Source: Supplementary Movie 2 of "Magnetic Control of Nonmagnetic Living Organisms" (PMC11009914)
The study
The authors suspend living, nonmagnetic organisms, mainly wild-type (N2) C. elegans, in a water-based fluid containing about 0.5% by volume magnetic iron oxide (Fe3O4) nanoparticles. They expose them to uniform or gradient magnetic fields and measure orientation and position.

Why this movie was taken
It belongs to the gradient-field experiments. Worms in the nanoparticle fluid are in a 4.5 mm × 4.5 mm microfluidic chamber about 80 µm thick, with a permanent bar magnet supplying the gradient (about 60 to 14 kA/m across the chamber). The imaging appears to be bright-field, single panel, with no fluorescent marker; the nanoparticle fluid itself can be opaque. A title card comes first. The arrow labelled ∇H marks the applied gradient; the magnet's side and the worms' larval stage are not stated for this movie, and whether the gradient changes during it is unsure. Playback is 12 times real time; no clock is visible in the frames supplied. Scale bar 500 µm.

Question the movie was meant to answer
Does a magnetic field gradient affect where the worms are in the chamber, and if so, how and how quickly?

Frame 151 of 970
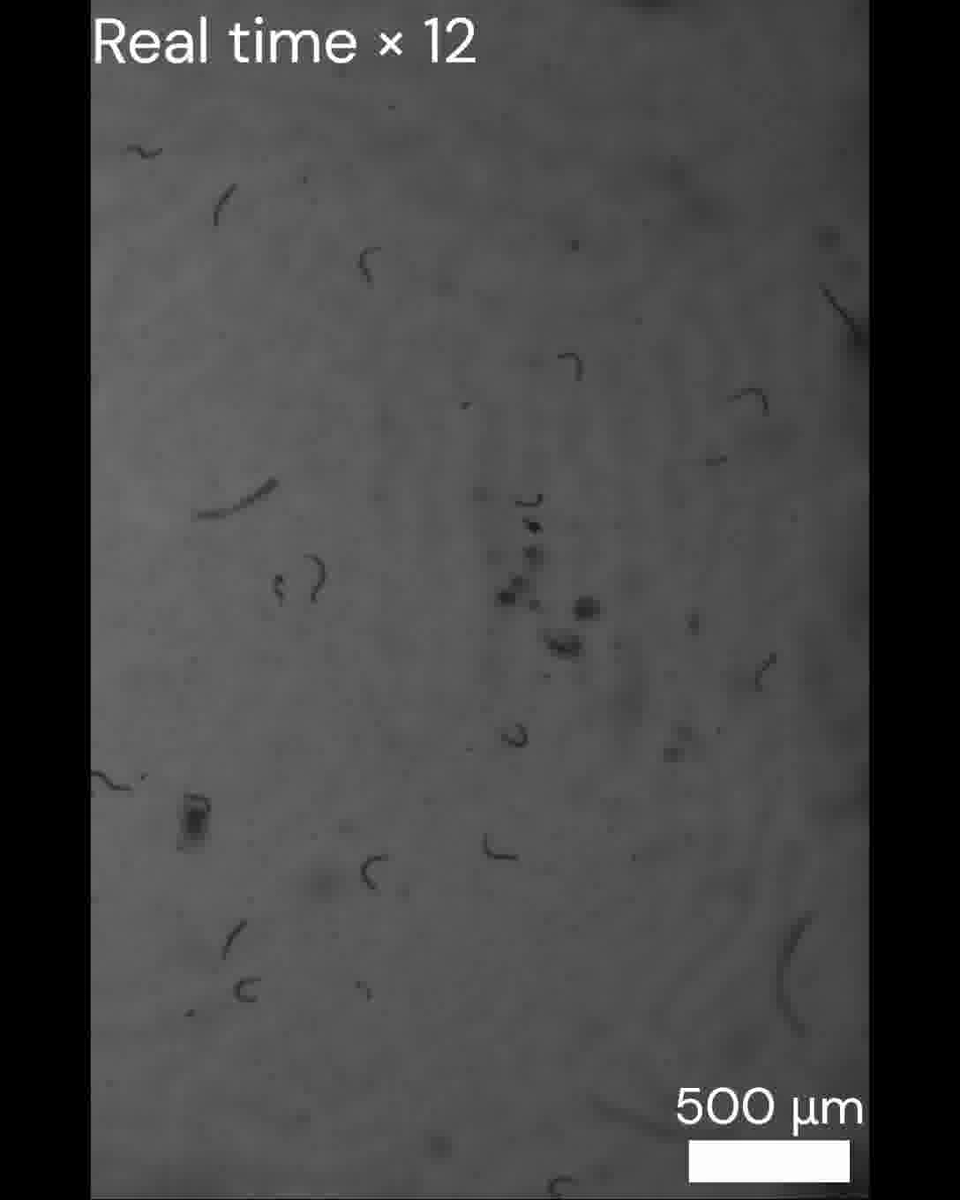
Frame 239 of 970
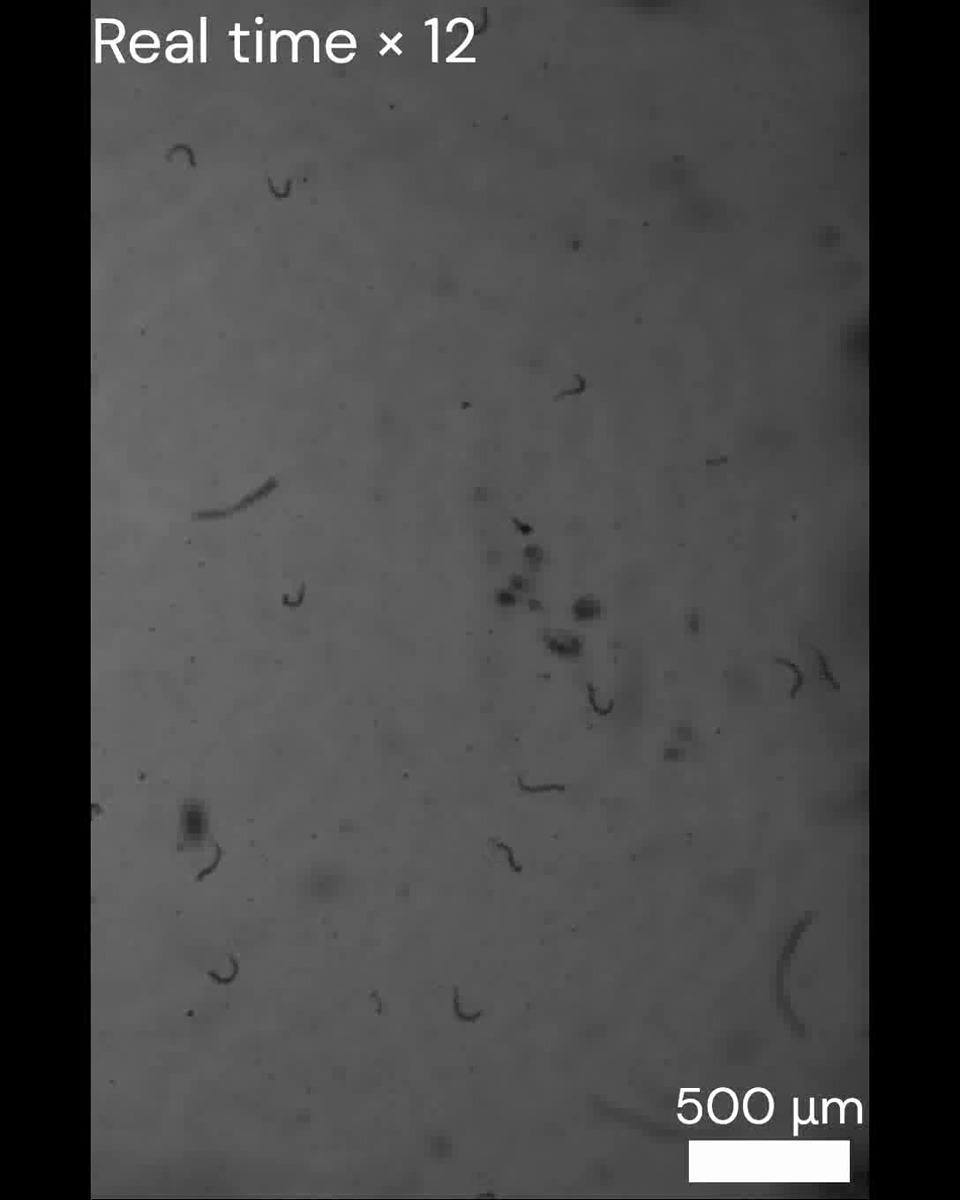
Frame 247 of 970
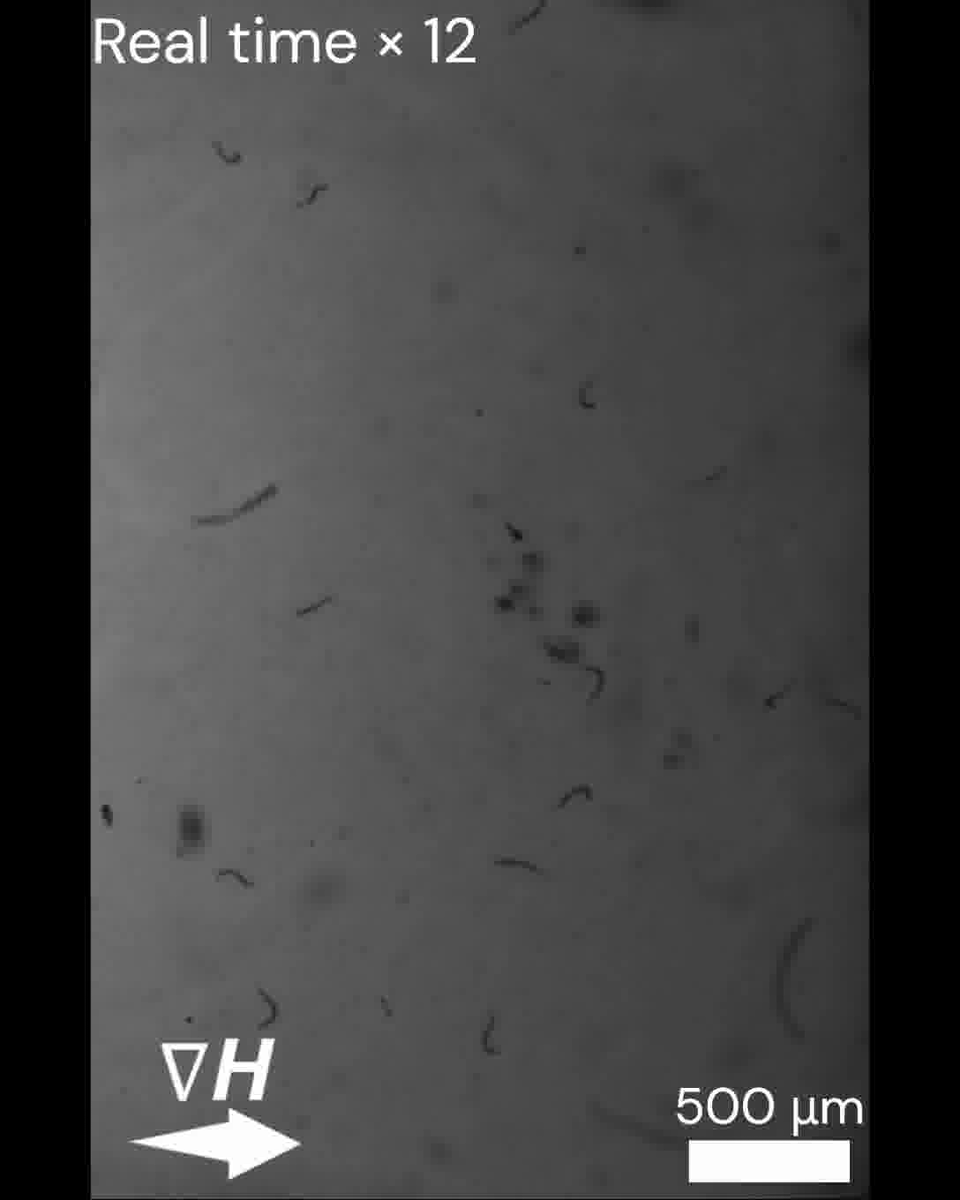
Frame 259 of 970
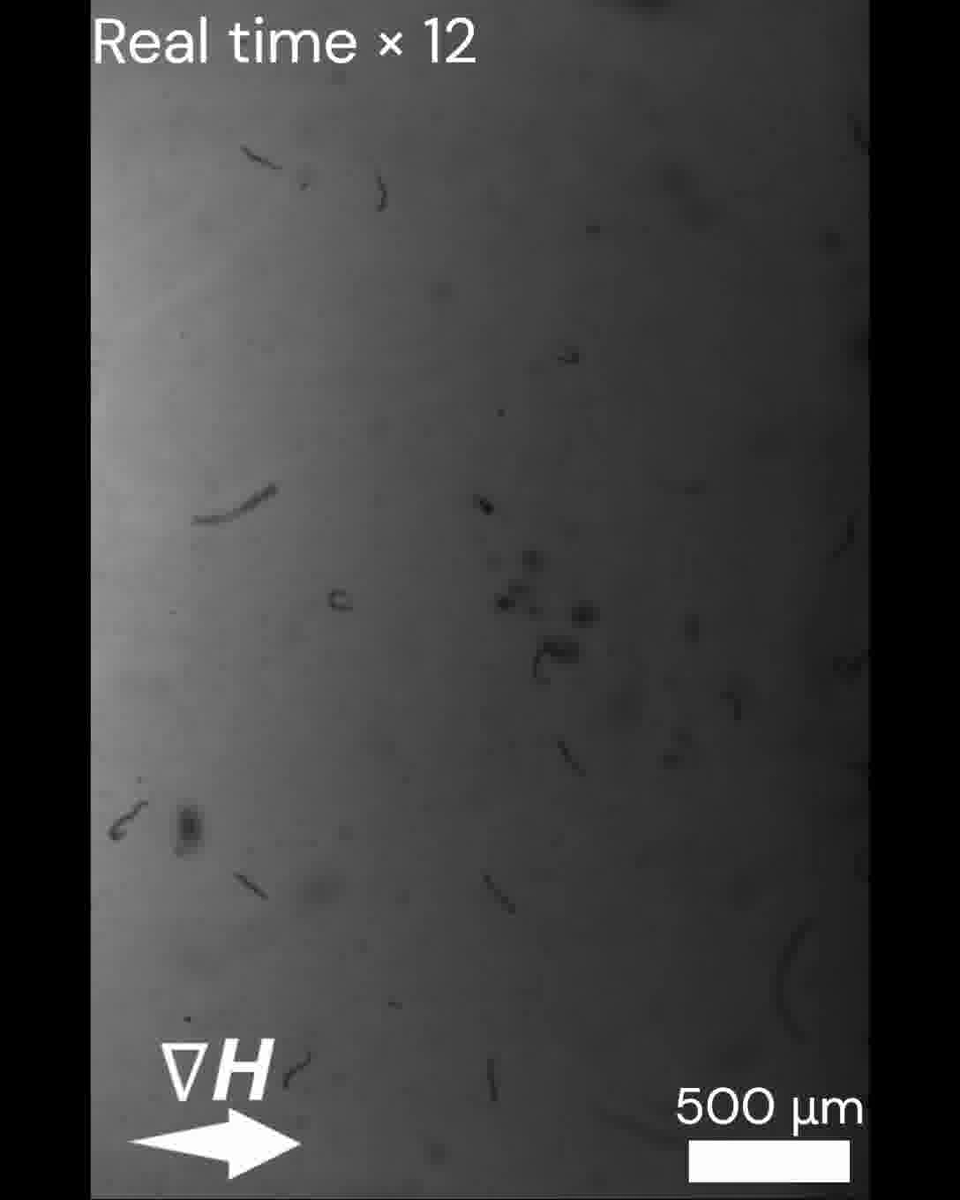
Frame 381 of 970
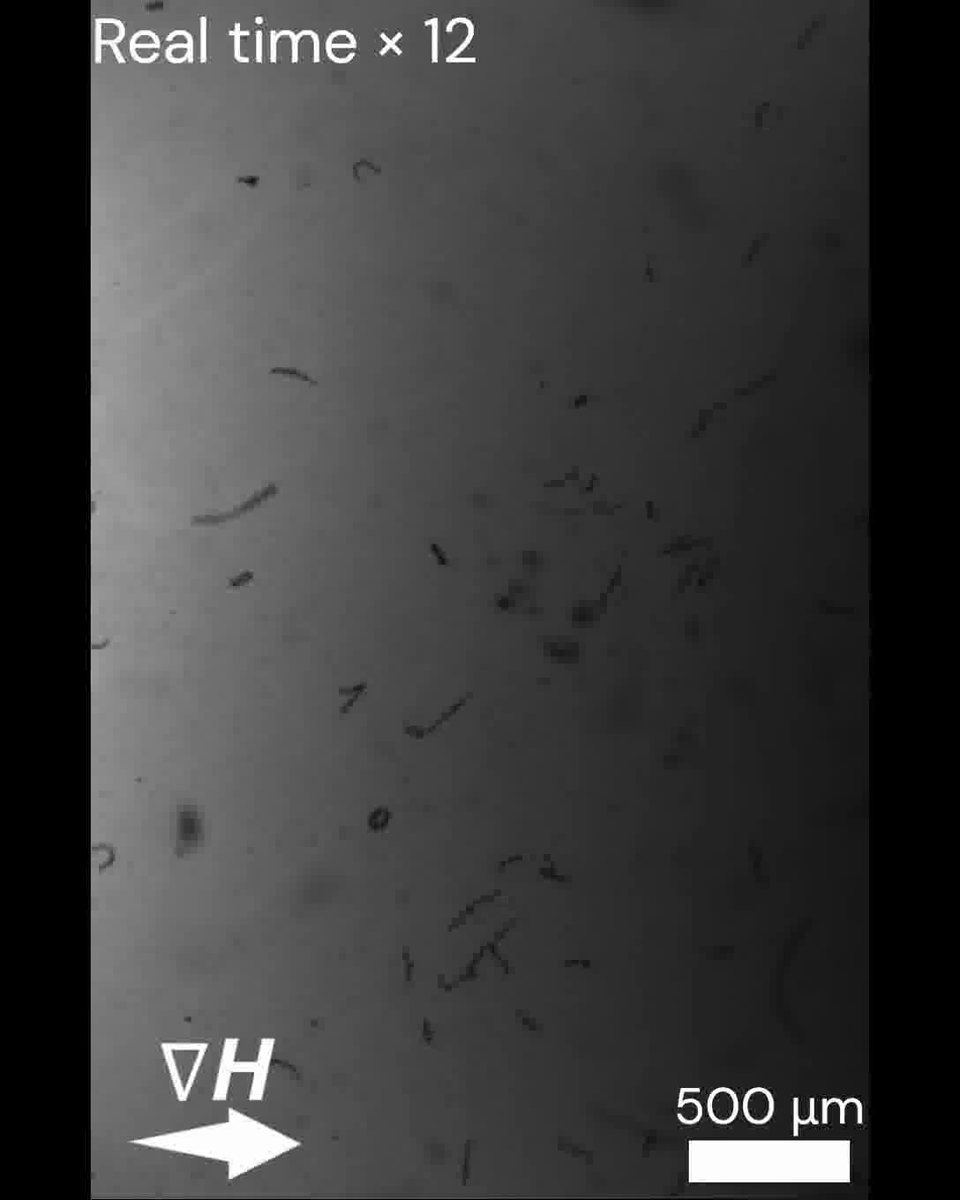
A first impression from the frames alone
Two-stage onset: a brief jump along ∇H, then an abrupt group reversal when the fluid brightness stops changing. Seen: as the arrow appears many worms jump along it, drifts are mixed by 259, and from about 261 nearly all worms move against it. The reversal coincides with the end of the fast brightness change. Worms near and far from the arrowhead side then drift at a similar 7–8 µm per frame. Established: the magnetic push on a nonmagnetic body depends on local fluid magnetisation and field gradient, so it should usually vary across a chamber where the field falls about fourfold. Inference: the first phase is probably fluid dragged toward the magnet. The near-uniform early drift may combine magnetophoresis with return flow, so the first-phase speed may overstate the true push. Bodies of different size moving at different speeds argue against flow alone.

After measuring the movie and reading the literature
Far-side worms lurch, then reverse in sequence
As the magnetic gradient is applied, worms on the bright side of the view lurch toward the darkening (probably magnet) side in two short bursts and then turn back, with worms nearer the dark side tending to turn first; what carries them is untested.

The cause of this onset motion is untested: the magnet is out of view, nothing reports fluid velocity, and no other movie repeats the event. What can be seen is narrower than the first reader wrote.

Between frames 241 and 243, 7 of 13 tracked bodies moved right by more than the pre-field 95th percentile step, all on the bright side or middle (7 of 9 at x<550, 0 of 4 beyond). A debris blob moved too, but it is a single body, and worms already drifted slightly right before the arrow. Fixed debris did not shift in x, so the stage did not cause it. A second burst at 253-259 moved 5 of 5 far-side bodies right while 5 of 6 nearer the dark side went left. The bursts match two brightness steps, with a vertical stage nudge between them. Repeated and blocky frames mean a small time cut is not fully excluded.

The reversal is not abrupt. All 4 far-side bodies turned at 259-261, but 4 of 6 near the dark side turned by 249. This ordering rests on 11 tracks and falls to p 0.07 without one worm. Brightness does not stop changing at 261; it slows.

The best reading is a placement transient: the magnet was brought up in about two moves, something surged toward it, and repulsion grew first where the field was strongest. The surge could be mechanical as easily as magnetic, since a uniform magnetic fluid in a closed chamber should not flow at once.

The near-uniform later drift is confirmed at about 7-8 µm per frame, and is if anything slower on the dark side, although the measured field falls steeply. Return flow is unproven: 94 of 116 large-body track-windows go left against 5 of 22 speck windows, but in 461-561 half the specks go left, many may be stuck, and speed does not scale with area among worm tracks.

The paper plots positions only at 0, 2, 3 and 4 minutes and does not discuss onset or flow; its Fig. 3 arrow convention is opposite to the movie's. Competition between ferrofluid flow and repulsion is known, as is flow toward magnets carrying nonmagnetic dye. The uniform-field and array movies show no jump, with low sensitivity. The useful message is practical: leave the first 20 or so movie frames after the arrow out of force estimates, and add neutral tracers.

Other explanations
(1) Mechanical or free-surface surge (about 40%). For: stage nudge, stepwise placement. Against: the nudge is in y and after the first burst; bursts lie along the gradient axis. Test needed: magnet move without nanoparticles; not available.
(2) Magnetically driven bulk flow (about 35%). For: direction and timing. Against: pressure balance in uniform fluid; no repeat in S3 (weak test).
(3) Splice or codec artefact (about 15%). For: repeated and blocky frames at 243-261; a time cut at 241-243 is not excluded. Against: fixed debris does not jump in x, shift is graded with x, second burst follows.
(4) Swimming or startle (about 10%). For: rightward bias before the arrow. Against: blob moves too, but it is one body.
Separate question, the later drift. Return flow carrying everything (about 15%, untested): 94 of 116 large-body track-windows (>=140 px) go left, against 5 of 22 tiny-speck windows left, 7 right, 10 still (counts from fractions). Against my reading: in 461-561 4 of 8 specks go left and 2 right; many specks may be stuck, magnetic clumps or at another depth. Crowding, thicker fluid, wall contact or saturation could also flatten or lower speed near the magnet; untested. Fig. S5 shows H falling steeply, so force should vary.

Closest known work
Nearest: PMC6915689 (opened at matching passages), a review: induced secondary ferrofluid flow explains deviations of diamagnetic bead paths, and magneto-convection competes with repulsion, sending 3.1 and 4.8 µm beads to field maxima and minima. Same: flow and push compete. Differs: continuous flow, beads, no onset. Left as new: only the time course in live worms, a two-burst lurch and staggered turn at magnet placement, in one movie.
PMC6190254 (opened at passages): dilute ferrofluid near a magnet makes flow toward high field that carries nonmagnetic dye. Differs: two-stream susceptibility mismatch, no animals, no reversal.
PMC11427765 (opened at passages): magnetically induced convection carries yeast along; labelled cells, positive magnetophoresis.
PMC8139950 (opened at passages): cells moved in ferrofluid; passages read report no onset flow.
PMC11009914: source paper.

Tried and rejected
Stage drift as cause of the jump: rejected, about 1 px in x. Simultaneous reversal at 261: rejected for staggered turning. Speed versus body area across worm tracks: none (rho -0.09, p 0.46, n=65), which does not support size-dependent push within that range; small classes slower but few. Tiny specks as tracers: mostly stationary before and after, few mobile. 'Right by >1 px' counts: too lax, replaced by the 95th percentile. Videos S1 and S3: no jump found, low sensitivity.

